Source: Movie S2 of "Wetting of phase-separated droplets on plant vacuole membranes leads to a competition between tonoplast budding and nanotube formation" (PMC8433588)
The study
The authors image living embryos of the plant Arabidopsis thaliana during seed development, when the single large vacuole of a cell is remodelled into multiple protein storage vacuoles. They combine live-cell imaging with a theoretical model and artificial vesicles to ask what physically shapes the tonoplast, the membrane that bounds the vacuole.

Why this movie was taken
It is part of the basic description of vacuoles in embryo cells, and follows them over time. Green is the tonoplast; the paper's embryo images use the tonoplast protein GFP-TPK1, though this movie's legend does not name the marker. Only green is visible in the frames shown; the vacuole interior has no separate colour. Confocal live imaging, single panel, no treatment stated. Field of view is 16 µm wide by 9 µm high. One second of playback is 12 s of real time; the interval between frames is not stated, and no clock or scale bar is printed. The exact embryo stage is not given.

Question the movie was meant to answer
How is the tonoplast membrane arranged at and inside the vacuole outline, and does that arrangement change over time?

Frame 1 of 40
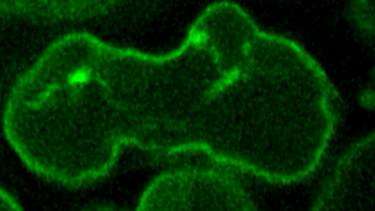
The tonoplast of an embryo cell encloses a single vacuole profile, lobed and narrowed at the middle, nearly spanning the 16 µm field. The tonoplast separates the lumen from the cytoplasm, and its transporters and channels control ion and water exchange. During seed development, the embryonic vacuole receives storage proteins and is remodelled into many protein storage vacuoles, so its membrane must bend and divide the lumen. This untreated time series asks where the tonoplast lies and whether it rearranges. The marker is probably GFP-TPK1, a potassium channel of this membrane, so signal reports membrane position and amount in the section, while luminal proteins go unseen.

At this moment the boundary is continuous around most of the profile, dimming only beside the inward fold at the constriction. Its broad bulges, small dome and notched far end show that the vacuole is not a simple turgid sphere. Tonoplast also lies inside the outline: a bright patch against the membrane at the dome base, another within the smaller lobe, a bright rod in the larger lobe beneath the dome, and fainter strands. The movie's legend calls this internal membrane tonoplast-derived nanotubules. Tubules bunched within one optical spot would give the patches, although folded sheets or vesicles could look similar in a single section. One section also cannot show whether they join the boundary, or whether the rounded neighbouring profiles are separate vacuoles or lobes of this one.

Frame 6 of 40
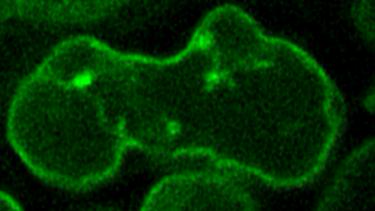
The tonoplast is behaving as two mechanically different parts: a boundary that holds its shape and internal membrane that is loose and mobile. The lobes, dome and narrowed middle persist while the whole profile shifts slowly sideways, by only about 0.04 µm per frame. Two bright patches, at the dome base and in the smaller lobe, keep within about 0.2 µm of their places relative to the outline, so they are probably attachment sites or stable bunches of tubule.

Below the dome base, a mobile piece elongates, swings and becomes branched but stays nearby, often linked to the patch by a faint strand. This favours tethered tubules over freely drifting vesicles. A second bright piece appears beyond the dome's far shoulder, shifts close to the boundary and back, then dims to a short rod. Near the constriction, strands and briefly small ring-like profiles appear, then a strand meets the inward fold; the rings could be looped tubules or vesicles.

Thermal motion or cytoplasmic forces at the attachments could move such slack membrane. Passage through the optical section probably explains much of the appearance and loss, so no net membrane gain or vacuole division is shown.

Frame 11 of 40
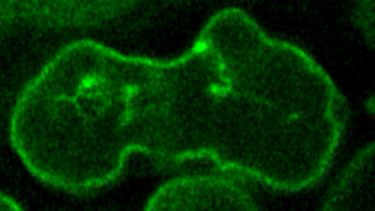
The internal tonoplast keeps rearranging around fixed points, while the boundary keeps its lobes, dome and constriction apart from a slight shift of the whole vacuole. The dome-base patch stays on the boundary as its mobile piece goes from a strand to a compact triangular profile, then to diffuse signal, and is now a hooked strand running back toward the patch. This strengthens the case for a flexible tether rooted there. From the smaller lobe's patch, a thin chain first reaches about 4 µm into the narrowed middle, then appears as two separate branched pieces and later as clumps. The patch itself persists, with a faint loop and now a fine three-way branch beside it. Branched, flexible tubules would look like this as they weave through the section, though folded sheets cut at changing angles could look alike.

Most strands outside the patches change form within one frame interval, so following a single strand is inference. The strand that met the inward fold no longer does. Such internal membrane probably stores excess area: in artificial vesicles, area left over when volume falls is stored in inward nanotubes (PMC6465328). No net gain or loss is evident.

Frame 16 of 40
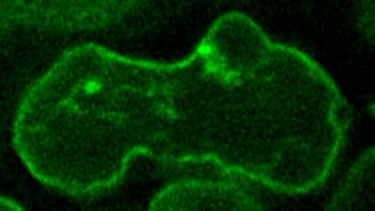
The internal tonoplast extends and folds up again without leaving its fixed points, as expected of slack membrane tethered at one end. From the dome-base patch, the hooked strand lengthens into a zigzag chain reaching into the larger lobe, appears as separate pieces, then gathers into a compact mass and now a short, thick band rejoining the patch. The pieces were probably one folded tubule or sheet weaving through the section, since the signal becomes continuous again, though fission and re-fusion cannot be excluded. The smaller lobe's patch likewise stays put while a long curved arm trails from it and then breaks up into faint strands.

Diffuse membrane briefly meets the inward fold again, so that contact recurs without persisting. A faint ring about 1.3 µm across appears in the larger lobe just before now; in its place there is now only a weak arc, about 1.5 µm nearer the boundary. It is too wide for a thin tubule's cross-section, so it may be a looped tubule or an internal vesicle. The boundary keeps its shape, so this motion does not visibly reshape or divide the vacuole.

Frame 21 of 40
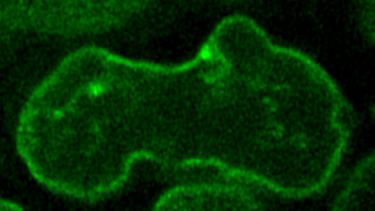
The internal tonoplast keeps flexing about the same two anchors, with no steady growth or withdrawal, as expected if slack membrane is being jostled rather than pulled along a track. In the smaller lobe, strands beside the fixed patch branch. A beaded strand next runs from that lobe toward a bright piece in the narrowed middle, spanning over 4 µm with gaps, then both vanish from the section. One bent arm roughly 3 µm long follows, then bright pieces near the boundary, and now only a short, beaded arm. The arm's appearance as a continuous line after looking broken favours one flexible tubule leaving and re-entering the section, although a sheet seen edge-on could look similar.

At the dome base, the tethered membrane splits into clumps, rejoins as a broad mass, stretches into a zigzag and now curls back as a hook beneath its patch. Such sharp bending implies a compliant structure, as narrow tubules would be. A short rod briefly beyond the dome and the scattered spots now in the larger lobe have no visible link to it and could be free vesicles or crossing tubules. The earlier large ring has not persisted, and the lobed boundary is essentially unchanged.

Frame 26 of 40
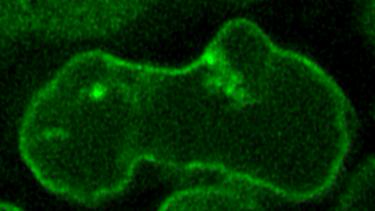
The internal tonoplast again spreads and gathers around its two anchors. At the dome base, the hooked strand breaks into clumps and a patchy loop, then condenses into a knotted band almost 3 µm long, now rejoined to its patch. Several bends of tubule or sheet are probably packed into this band. The scattered spots in the larger lobe thin out over the same period, but leaving the section explains that as well as joining the cluster.

In the smaller lobe, an arm extends from the fixed patch as a continuous curve about 3 µm long, then appears forked and detached, and only a short piece remains near the boundary. The narrowed middle, which held bright pieces earlier, now shows only faint curved strands that come and go, as thin tubules or large, dim vesicles would.

The boundary keeps its lobes and its inward fold, but the small notch at the larger lobe's far end flattens and a stepped ledge beside the fold becomes smoother. These are local shifts of roughly 0.1–0.2 µm. The outline is therefore not entirely rigid, though a slight focus drift could produce both changes.

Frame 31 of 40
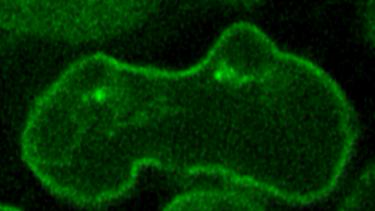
The internal tonoplast loses its visible contact with the boundary at the dome base. The bright patch there first touches the membrane, then slips inward step by step until a dark gap of roughly 0.5 µm separates them, while the boundary behind it stays smooth and continuous. After keeping within about 0.2 µm of one place for 27 frames, the patch moves about 0.7 µm in four. It is therefore a compact bunch of membrane that can move, not a permanent anchor. The outline changes no faster now than before, so real movement is likelier than focus drift alone, though a tilted attachment leaving the section is not excluded. The patch may have detached, or it may still join the tonoplast above or below the section through a neck that slid or stretched.

The patch keeps its mobile piece with it, so the two probably form one structure. That piece bunches up, faint strands briefly spread across the dome's mouth, and now a short band lies there. In the smaller lobe, the patch holds its place while branching strands beside it fan out faintly toward the constriction. The lobes and dome persist, with no division.

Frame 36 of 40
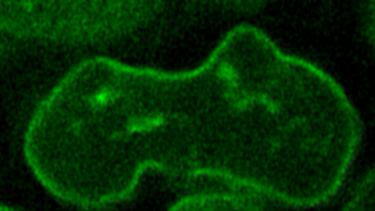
The internal tonoplast near the dome unfolds without drifting off. Its bright patch loses its separate identity and becomes part of a chain roughly 3 µm long, which reaches into the larger lobe, shortens to a thick band, curves across the dome's mouth and now bends in a zigzag. This supports patch and mobile piece being one flexible structure, its brightness reflecting how tightly it is folded. One end stays beside the dome base and nearly meets the boundary midway, so an attachment outside the section seems likelier than full detachment, though a gap is visible again.

In the smaller lobe, the anchored patch holds still while a second compact piece appears toward the constriction, changes between spot and short rod, and is now a band about 1.5 µm long. It probably gathered from the faint strands there or entered the section; no lasting link to the patch is visible.

The dome keeps its width and the curvature of its tip while membrane moves at its mouth, so this motion does not visibly pull the boundary, and the vacuole remains undivided.

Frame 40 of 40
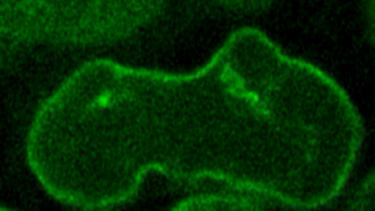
The internal tonoplast keeps folding and unfolding to the end, while the boundary still encloses one undivided vacuole. Near the dome, the flexible chain bends into an inverted V, with a faint strand briefly crossing the dome's mouth toward the opposite shoulder. It then appears as two clumps, curls at its free end and finishes as a continuous zigzag almost 3 µm long. Its other end stays close to the dome base throughout, which favours a tether outside the section, although no junction is resolved.

In the smaller lobe, the second compact piece fades to diffuse strands and disappears while the bright patch beside it persists. It probably unfolded or left the section; fusion with other membrane is not seen.

Bright internal membrane in the section is now about 30% below its level in the first ten frames, while mean signal inside the vacuole is unchanged. Membrane has thus more likely dispersed or moved out of the section than been lost. Overall, this movie shows a fairly stable boundary, with about nine-tenths of it shifting by less than 0.15 µm, and mobile internal membrane, probably tubular excess area. Whether that reserve later helps form protein storage vacuoles is not tested here.

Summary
The tonoplast of this embryo cell encloses one lobed vacuole and separates its lumen from the cytoplasm. Additional membrane lies inside the outline. The movie's legend calls it tonoplast-derived nanotubules, which probably store area the boundary does not need. Only frame numbers can be given, because the frame interval is not stated.

From frames 1 to 26, the internal membrane repeatedly extends, bends and bunches around two bright patches, one on the boundary at the dome base and one inside the smaller lobe. Strands and bright pieces also cross the narrowed middle until about frame 18; after that mostly faint strands appear there, apart from a compact piece at its edge (frames 32 to 37). Between frames 27 and 31, the dome-base patch moves about 0.5 µm inward from the boundary. By frame 36 it has merged into a flexible chain, which ends as a zigzag almost 3 µm long at frame 40. The smaller lobe's patch persists throughout, while strands beside it come and go.

The boundary keeps its lobes, dome and constriction, although a notch at the larger lobe's far end flattens and a ledge beside the inward fold smooths. The vacuole does not divide. Bright internal membrane in the section falls by about 30% between the first and last ten frames while mean internal signal holds steady, which suggests dispersal or movement out of the section rather than membrane loss.

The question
The movie answers the question partly. The tonoplast forms a largely continuous, lobed boundary, and more tonoplast lies within the outline as compact patches and strands (frames 1 and 11). The internal arrangement clearly changes: the membrane near the dome is a hooked strand in frame 11, a curl in frame 21, a short band off the boundary in frame 31 and a zigzag in frame 40. Most strands outside the patches rearrange within one frame interval, whereas about nine-tenths of the boundary shifts by less than 0.15 µm over the whole movie.

A single section does not by itself prove that the internal membrane is tubular, or show whether it joins the boundary. It also cannot fully separate remodelling from passage through focus, or link this motion to protein storage vacuole formation. Other work links protein droplets that wet the tonoplast to buds and nanotubes (PMC12707062), but the lumen is unlabelled here.

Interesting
1. The dome-base patch leaves the boundary by frame 31, yet its chain stays nearby. The attachment may be a sliding neck, or it may have been cut. The patch moved abruptly while the outline did not, so I am fairly confident of real movement, but not of detachment. Fast volumetric imaging, with photobleaching of the chain to test for recovery from the boundary, would help.

2. The smaller lobe's patch stays within about 0.2 µm of its place relative to the outline from frame 1 to 40, though no stable contact with the boundary is visible. It is probably tethered above or below the section, since a free body should wander, unless the lumen is locally gel-like. Its brightness suggests stacked membrane; in vacuolar bulbs, sticking of layers by GFP dimers has been proposed (PMC4411111). Confidence is moderate. Z-stacks would reveal a tether, a monomeric tag would test sticking, and tracking luminal particles would test viscosity.

3. The boundary keeps its dome, inward fold and constriction while internal membrane moves. Neighbouring compartments, the cytoskeleton or unseen protein droplets wetting the membrane may hold this shape, or tension may simply be low. In the same study's hexanediol movie, sharp membrane ridges relax once droplets dissolve. Confidence in any one cause is low. A luminal protein marker, hexanediol, actin disruption and osmotic shifts could distinguish them.

